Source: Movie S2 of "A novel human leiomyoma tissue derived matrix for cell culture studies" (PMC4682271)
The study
The authors prepare Myogel, a gelatinous protein extract of human benign uterine leiomyoma, and compare it with mouse tumour-derived Matrigel and other matrices in cell culture assays.

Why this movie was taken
It is one of three hanging-drop films (pure collagen, Myogel-collagen, Matrigel-collagen); this one is Myogel-collagen (collagen 1.5 mg/ml, Myogel 4.3 mg/ml). Human tongue squamous carcinoma HSC-3 cells, expressing cytoplasmic GFP and nuclear H2B-mCherry, are embedded in the drop; mimosine was added to synchronise the cell cycle. Left panel: nuclear signal in grey. Right panel: coloured shapes matching nuclei, apparently the software's segmentation and tracking; the colour code is not explained in the text available. Images were taken every 15 min for 20 h with a 40x objective over a 19.8 µm z-stack; how the stack was flattened is not stated. The file has 80 frames, some apparently repeated. No clock or scale bar is visible.

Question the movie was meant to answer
How do individual carcinoma cells move within a 3D Myogel-collagen matrix, as followed by their nuclei?

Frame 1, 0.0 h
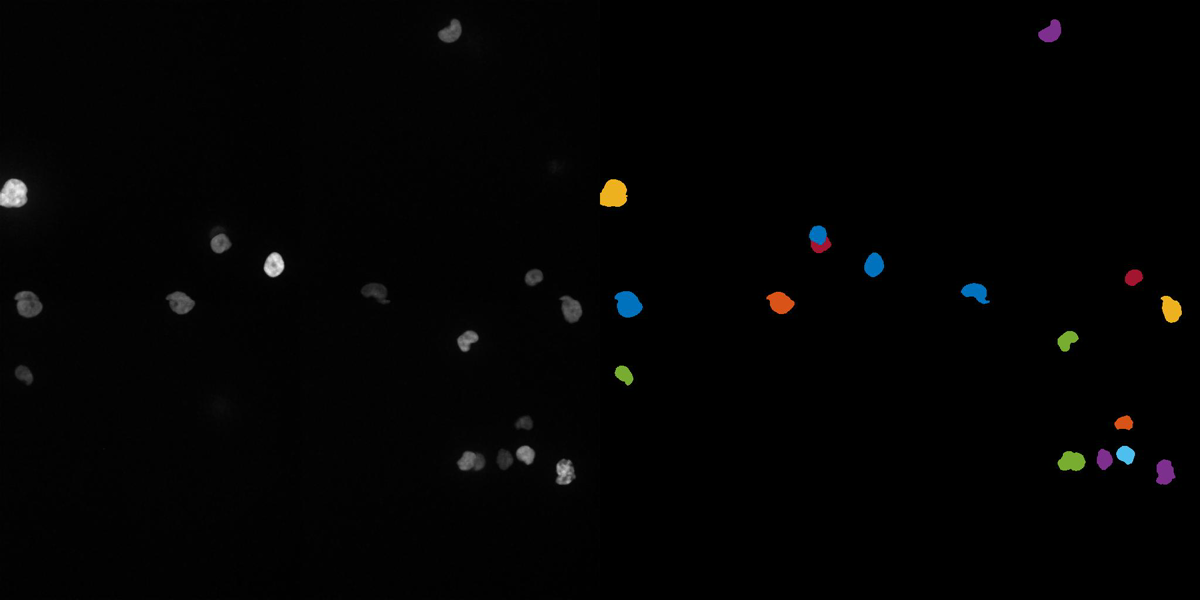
HSC-3 tongue carcinoma cells are suspended singly or in loose groups in a collagen gel enriched with Myogel, a human leiomyoma extract. H2B-mCherry is built into chromatin, so we see only nuclei; the cell bodies, protrusions and fibres are dark here. In 3D matrices generally, a migrating cell grips or pushes against fibres, contracts with actomyosin, and squeezes or digests its way through the pores. The nucleus, its largest and stiffest organelle (PMC6627020), is pulled or pushed along and often deforms, so its track and shape report movement indirectly. Mimosine typically holds cells near the G1/S boundary, which should limit division while motility is followed.

At the start, about eighteen nuclei lie mostly apart, with one looser neighbourhood of several. Most are compact and rounded, but some are kidney-shaped, suggesting that matrix or cytoskeletal forces already bend them, although lobed nuclei are also common in carcinoma cells. The faint central nucleus seems to have a tail, but this lies on a stitching seam between image tiles and is no evidence of force. I see no clear metaphase plate or anaphase pair; one coarsely speckled nucleus could be condensing its chromatin or dying. Brightness differs widely, probably from reporter expression and depth. Two touching nuclei are segmented as one object, perhaps neighbours, overlap in depth or a binucleate cell. A single frame cannot show who is motile.

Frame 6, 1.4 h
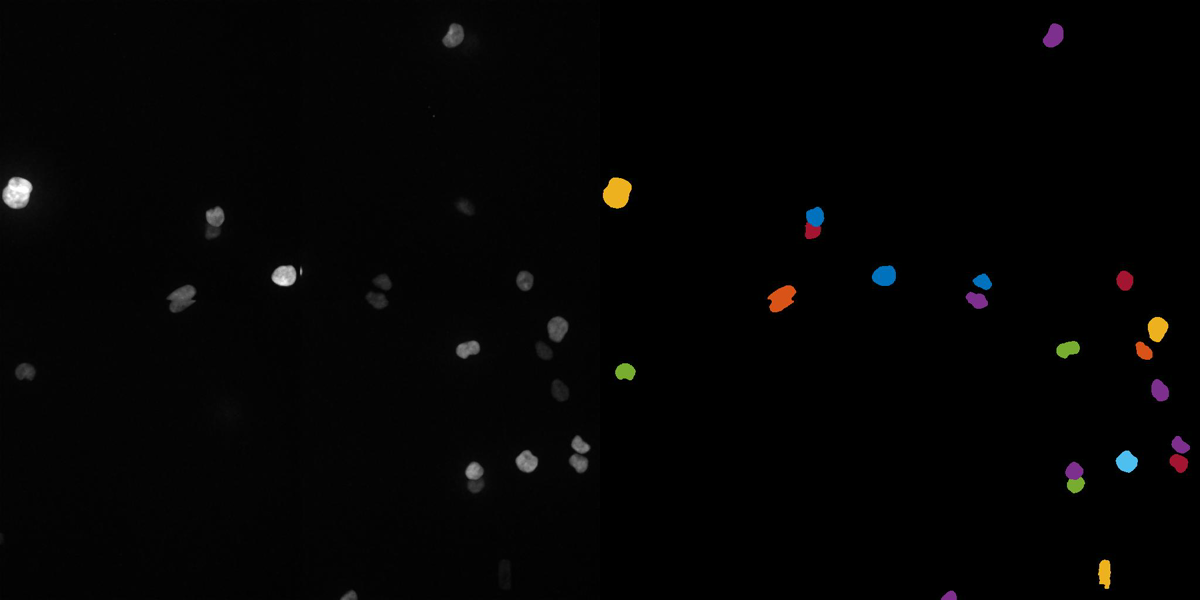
Two carcinoma cells complete mitosis. The speckled nucleus I called ambiguous was condensing its chromosomes, not dying: its H2B-mCherry becomes compact and intense by 0.3–0.6 h, two bright masses separate by 0.8 h, and by 1.4 h they are dimmer daughter nuclei as chromatin decondenses. The faint central cell does the same at lower brightness. Its chromatin turns grainy by 0.3 h and packs by 0.6 h into a bar nearly twice as bright as the starting nucleus, with almost the same total signal, so this is condensation rather than a rise into depth. Two bodies lie apart by 1.1 h, and by 1.4 h they are dim, rounded daughters. Both cells were probably already past mimosine's G1/S block.

Motility is uneven. Two dim nuclei leave the loose neighbourhood, covering several nuclear diameters mostly by 0.8 h before slowing; the tracker may have swapped them. Most other cells reshape or rotate their nuclei with little net travel, consistent with actomyosin tugging without sustained traction. The touching pair resolves into two nuclei turning around each other, and one cell leaves the field.

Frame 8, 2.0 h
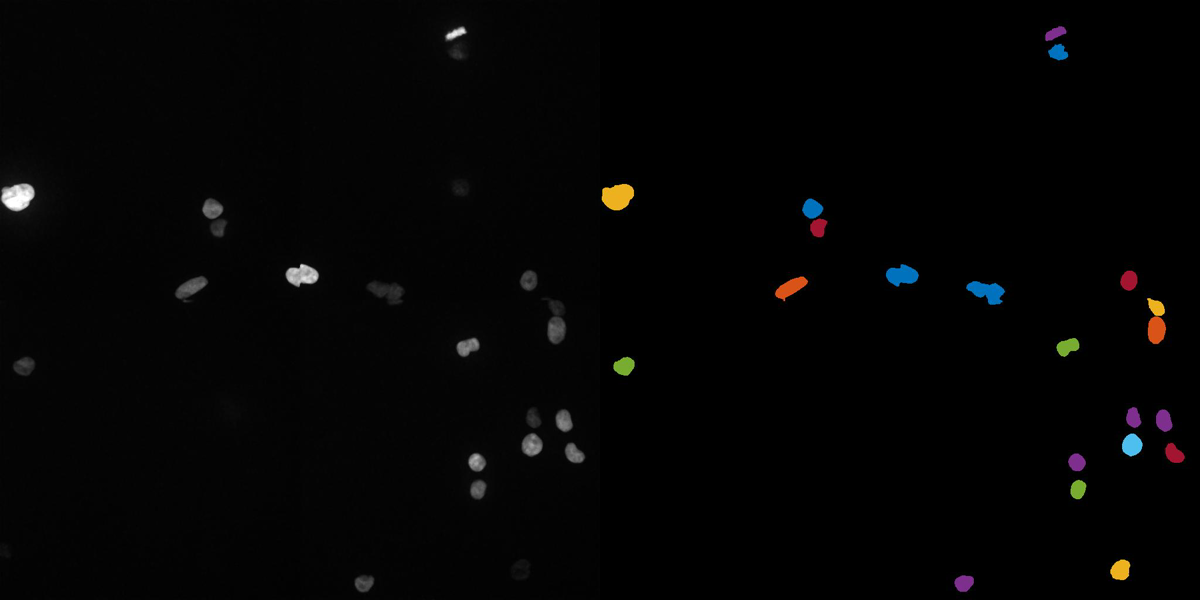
Another HSC-3 cell, the one at the top, enters mitosis. Its kidney-shaped nucleus condenses into an irregular bright mass by 1.7 h and a narrow, intense bar by 2.0 h, a metaphase plate seen nearly edge-on. Chromosomes packed onto the spindle equator concentrate the H2B-mCherry. The dim nucleus beside it is probably a neighbour, since anaphase has not started. Like the first two dividers, this cell was probably past the G1/S block, or the block was incomplete.

Other cells travel further than before. In the right-hand neighbourhood, one dim nucleus slips past a larger, nearly stationary one, about two nuclear diameters, and the tracker swaps their colours. Another dim nucleus moves in beside a neighbour, while two close pairs separate. Whether traction or space in the gel drives this cannot be read from nuclei.

The bright central nucleus looks notched as it crosses the stitching seam, and the oblique nucleus loses its doubled outline, so neither change indicates division or squeezing.

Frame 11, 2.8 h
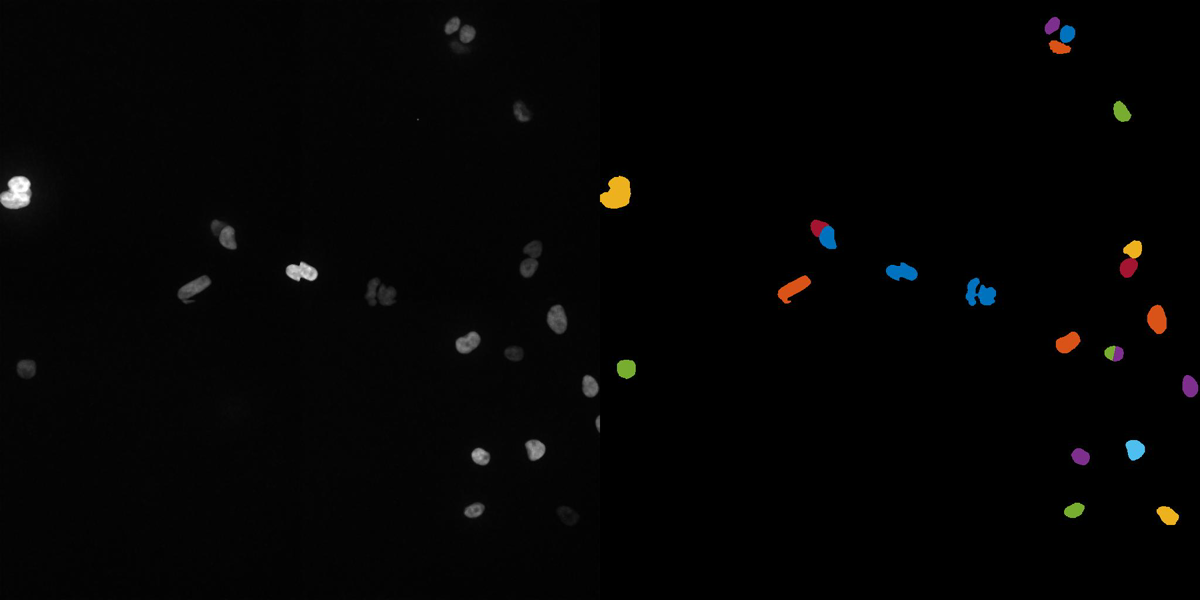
The top HSC-3 cell completes chromosome segregation. Its metaphase plate splits into two parallel bright bars by 2.3 h (anaphase), and by 2.8 h these are dimmer, rounded daughter nuclei as the H2B-mCherry spreads through decondensing chromatin. The dim nucleus below them persists, confirming a neighbour.

Motility stays concentrated in a few cells. A faint nucleus between this pair and the middle of the field travels about five nuclear diameters and sharpens, probably also rising into the imaged depth. The dim nucleus beside the large one on the right crosses to the next cell and slips past it, while another leaves the lower-right neighbourhood. These paths diverge and slower cells lie among them, so gel drift alone cannot explain them; probably these cells exert their own traction.

Sister cells behave differently. The lower-right daughters of the first division lie about two diameters apart and are reaching the edge of the field, whereas the faint central daughters stay in contact and only turn around each other, the gap between them rotating by about 90°.

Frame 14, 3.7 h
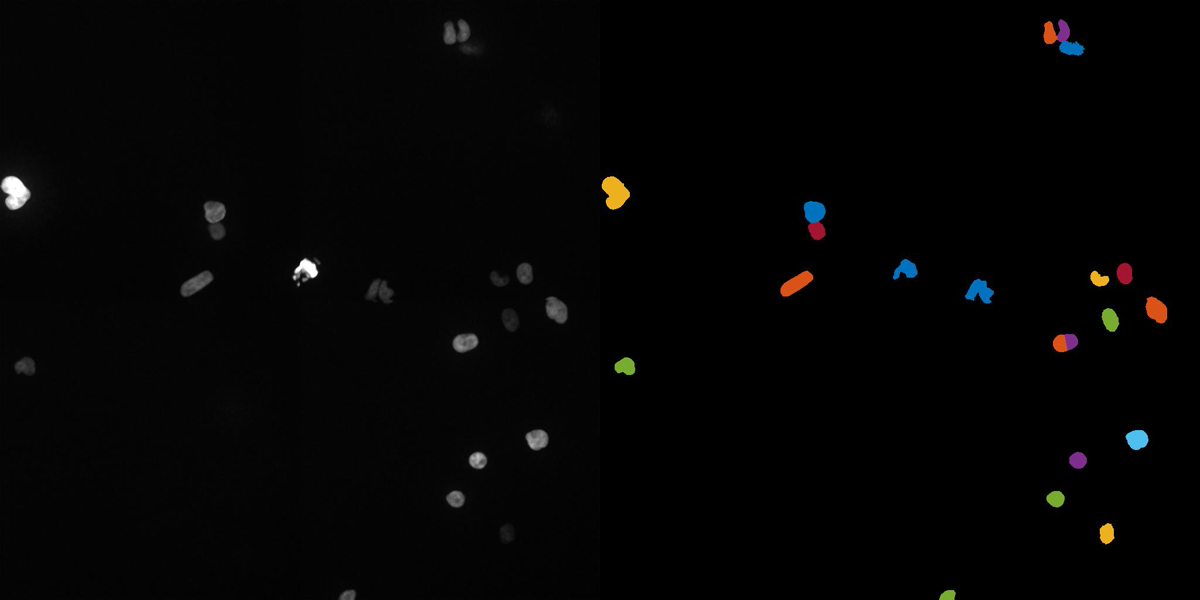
The bright central HSC-3 cell is condensing its chromatin, probably entering mitosis. Its two-lobed nucleus brightens and coarsens from 3.1 h, becomes a ragged, intense ring by 3.4 h, and by 3.7 h is an uneven mass with small separate pieces around it. A ring of chromosomes with others not yet captured at the spindle equator is what prometaphase looks like; apoptotic fragmentation could also leave pieces, so a plate or anaphase would decide. The stitching seam that notched this nucleus cannot explain the condensation.

Movement remains selective. The dim lower-right nucleus advances steadily by about three diameters, while larger neighbours barely shift, favouring cell-generated movement over gel drift. In the left pair, the brighter nucleus swings around the dimmer one to sit above it. The upper-right nucleus fades until tracking loses it, probably leaving the imaged depth.

The top daughters stay adjacent and turn, with no dispersal yet. The kidney-shaped right-hand nucleus acquires two tracking labels but does not divide.

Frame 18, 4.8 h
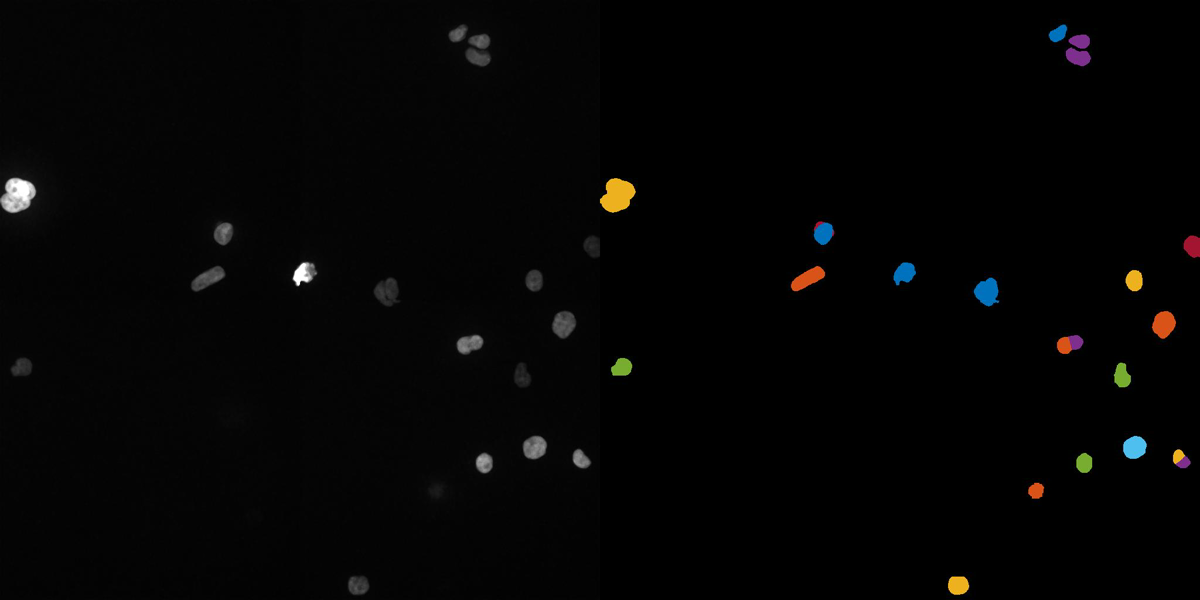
The bright central HSC-3 cell is held in a prolonged prometaphase. Its chromatin packs into a compact, knobbly mass by 4.2 h, then shows small pieces beside it again from 4.5 h, like chromosomes not yet gathered at the spindle equator, and it forms no clear plate or anaphase. It has stayed condensed for over an hour, whereas the first three dividers separated their chromosomes within roughly half an hour of compacting. Apoptotic fragmentation is a less likely alternative, because the pieces rejoin the main mass rather than multiplying.

Fast movement again belongs mainly to dim nuclei. One overlaps its brighter right-hand neighbour at 3.9 h, emerges beyond it and reaches the field edge, about five diameters in all, while tracking swaps their labels. Another passes the kidney-shaped nucleus, elongating and then becoming pear-shaped, as if its cell were pulling it through tight matrix. The lower-right traveller changes course and exits below.

The kidney-shaped nucleus develops a waist without condensing, so it is lobed or two overlapping nuclei rather than dividing. The top daughters begin to separate slightly.

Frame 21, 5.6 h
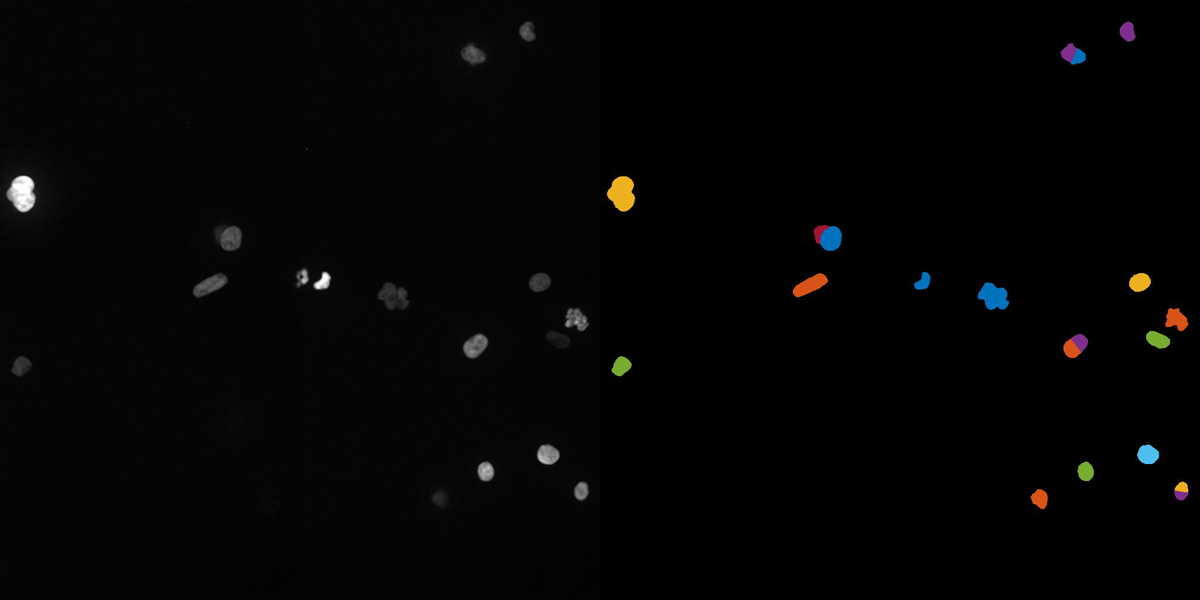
The bright central HSC-3 cell segregates its chromosomes. Its ragged chromatin narrows to a compact bar at 5.4 h, fitting a metaphase plate seen edge-on, and by 5.6 h two bodies lie more than a nuclear diameter apart, one dense and curved, the other dimmer and ring-like. The imbalance could mean uneven segregation, but the dimmer body lies on the stitching seam, where signal may be lost. Segregation comes about 2.5 h after condensation began, so this mitosis was strongly delayed.

The large right-hand nucleus is still smooth at 5.4 h, but by 5.6 h its H2B-mCherry forms separate clumps with a ragged outline. The first divider's speckling preceded mitosis, so this is probably prophase or prometaphase; a plate would confirm it.

The faint daughter pair beside the dividing cell shows four or five lobes without brightening, fitting two lobed nuclei that overlap and partly cross the seam. The kidney-shaped nucleus smooths to an oval, favouring one lobed nucleus over an overlapping pair.

In the top trio, the cells line up, then one pulls away by several diameters while the other two overlap; one of these is coarsely textured at 5.4 h and may be condensing. The pear-shaped traveller elongates and stops beside the clumped nucleus.

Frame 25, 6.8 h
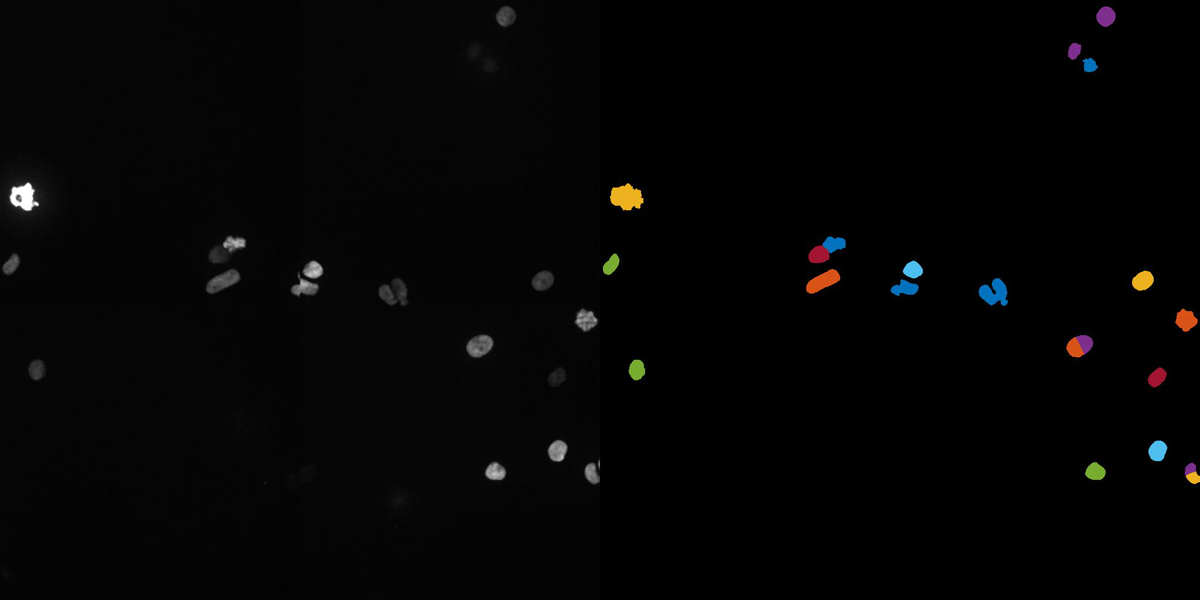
The bright central HSC-3 cell exits mitosis: its two chromatin masses are comparable in size at 5.9 h, move apart, then enlarge and dim by 6.8 h as chromatin decondenses. Its slow mitosis and one lobed daughter hint at faulty chromosome segregation. The daughters then come back together.

Two more cells condense their chromatin. The bright left-edge nucleus turns stranded by 6.2 h and by 6.8 h is a ragged ring, probably a prometaphase rosette seen end-on. Both its lobes condense together, fitting one bilobed nucleus or a binucleate cell. The brighter nucleus of the left pair clumps at 6.5 h and compacts. The clumped right-hand cell has stayed condensed for over an hour without a plate, perhaps delayed. This clustering may reflect cells leaving the mimosine block together.

In the overlapping top pair, one nucleus looks grainy at 5.9 h and is a bright, narrow bar at 6.2 h; two smooth nuclei lie there at 6.5 h, then both fade, probably out of the imaged depth. A division tilted in depth is possible, but a flattened nucleus seen edge-on would also fit. The dim traveller beside the clumped cell moves off again, about two diameters downward.

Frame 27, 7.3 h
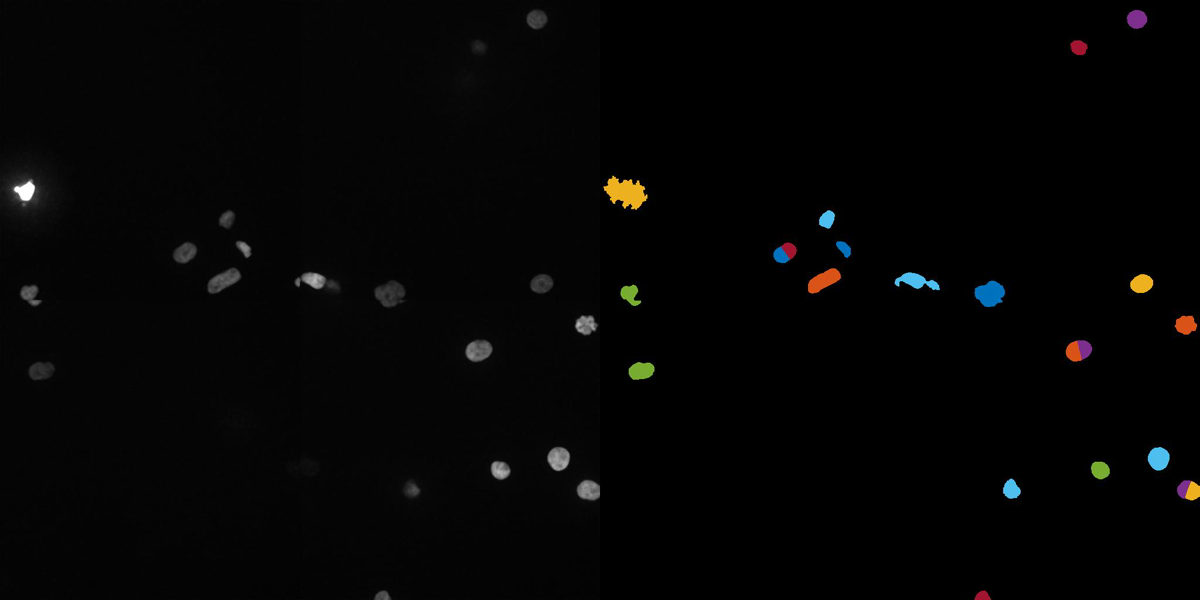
The brighter HSC-3 cell of the left pair divides. Its clumped chromosomes separate into two small, parallel bright masses by 7.0 h (anaphase), and by 7.3 h these are dimmer daughter nuclei further apart, as chromatin decondenses. It took about half an hour from clumping at 6.5 h to segregation, like the first three dividers. Its dim neighbour moves away over the same interval.

The left-edge cell's ring packs into a compact, intense mass, consistent with chromosomes gathering at the spindle equator, but no anaphase appears. The clumped right-hand cell still shows neither plate nor segregation after about 1.7 h, so a mitotic delay, or a cell that is not in normal mitosis, looks more likely.

The dim traveller below it leaves the field to the right. The nucleus below the left-edge mitosis moves inward; its hooked outline at 7.3 h is a fragment displaced at the stitching seam it is crossing, so it is no sign of pulling. The central daughters line up and then overlap, so their paths are uncertain.

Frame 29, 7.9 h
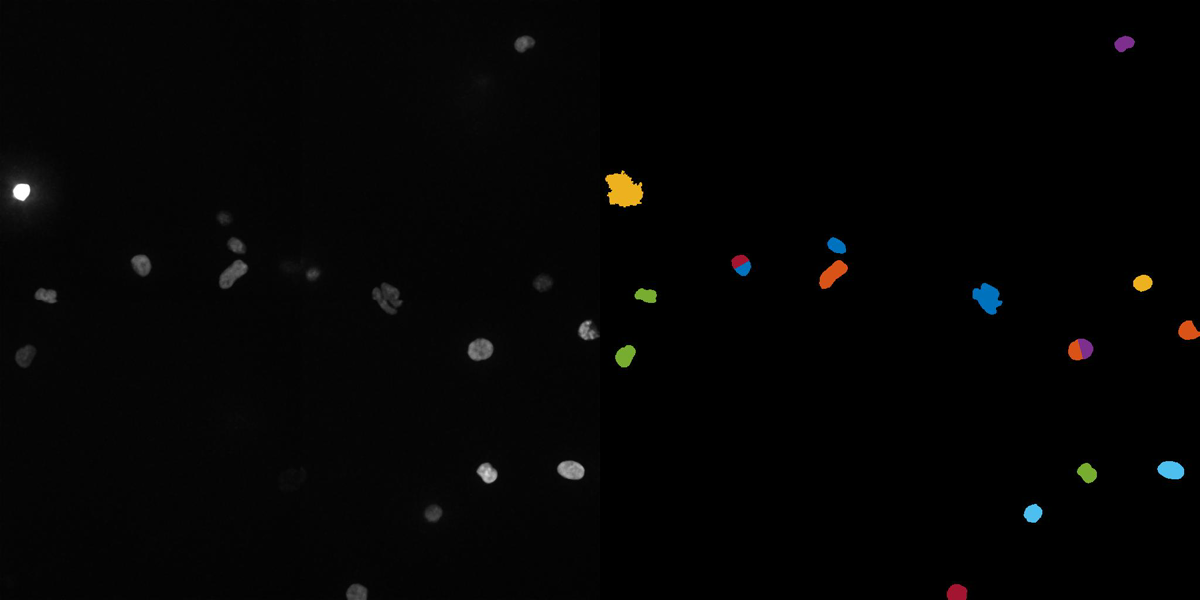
Two HSC-3 cells remain condensed without segregating. The left-edge cell's H2B-mCherry rounds into a smooth, intense ball, about 1.7 h after it turned stranded. A delayed metaphase or a shrunken, dying nucleus would both fit, and the central cell, which divided after a long condensed phase, warns against choosing yet. The clumped right-hand nucleus keeps its coarse clumps after about 2.3 h as it slips partly out of the field.

The faint daughter pair opens from an overlapping, folded-looking outline into separate elongated bodies without marked brightening, so its changing shape comes from two nuclei turning over each other rather than from mitotic condensation. The central daughters and one daughter of the left pair dim, probably by leaving the imaged depth.

The left pair's former neighbour travels about two diameters further left, while an upper-right nucleus moves down and becomes indented, and a lower-right one moves down and right. The large right-hand nucleus between them barely shifts, which again favours cell-generated movement over gel drift.

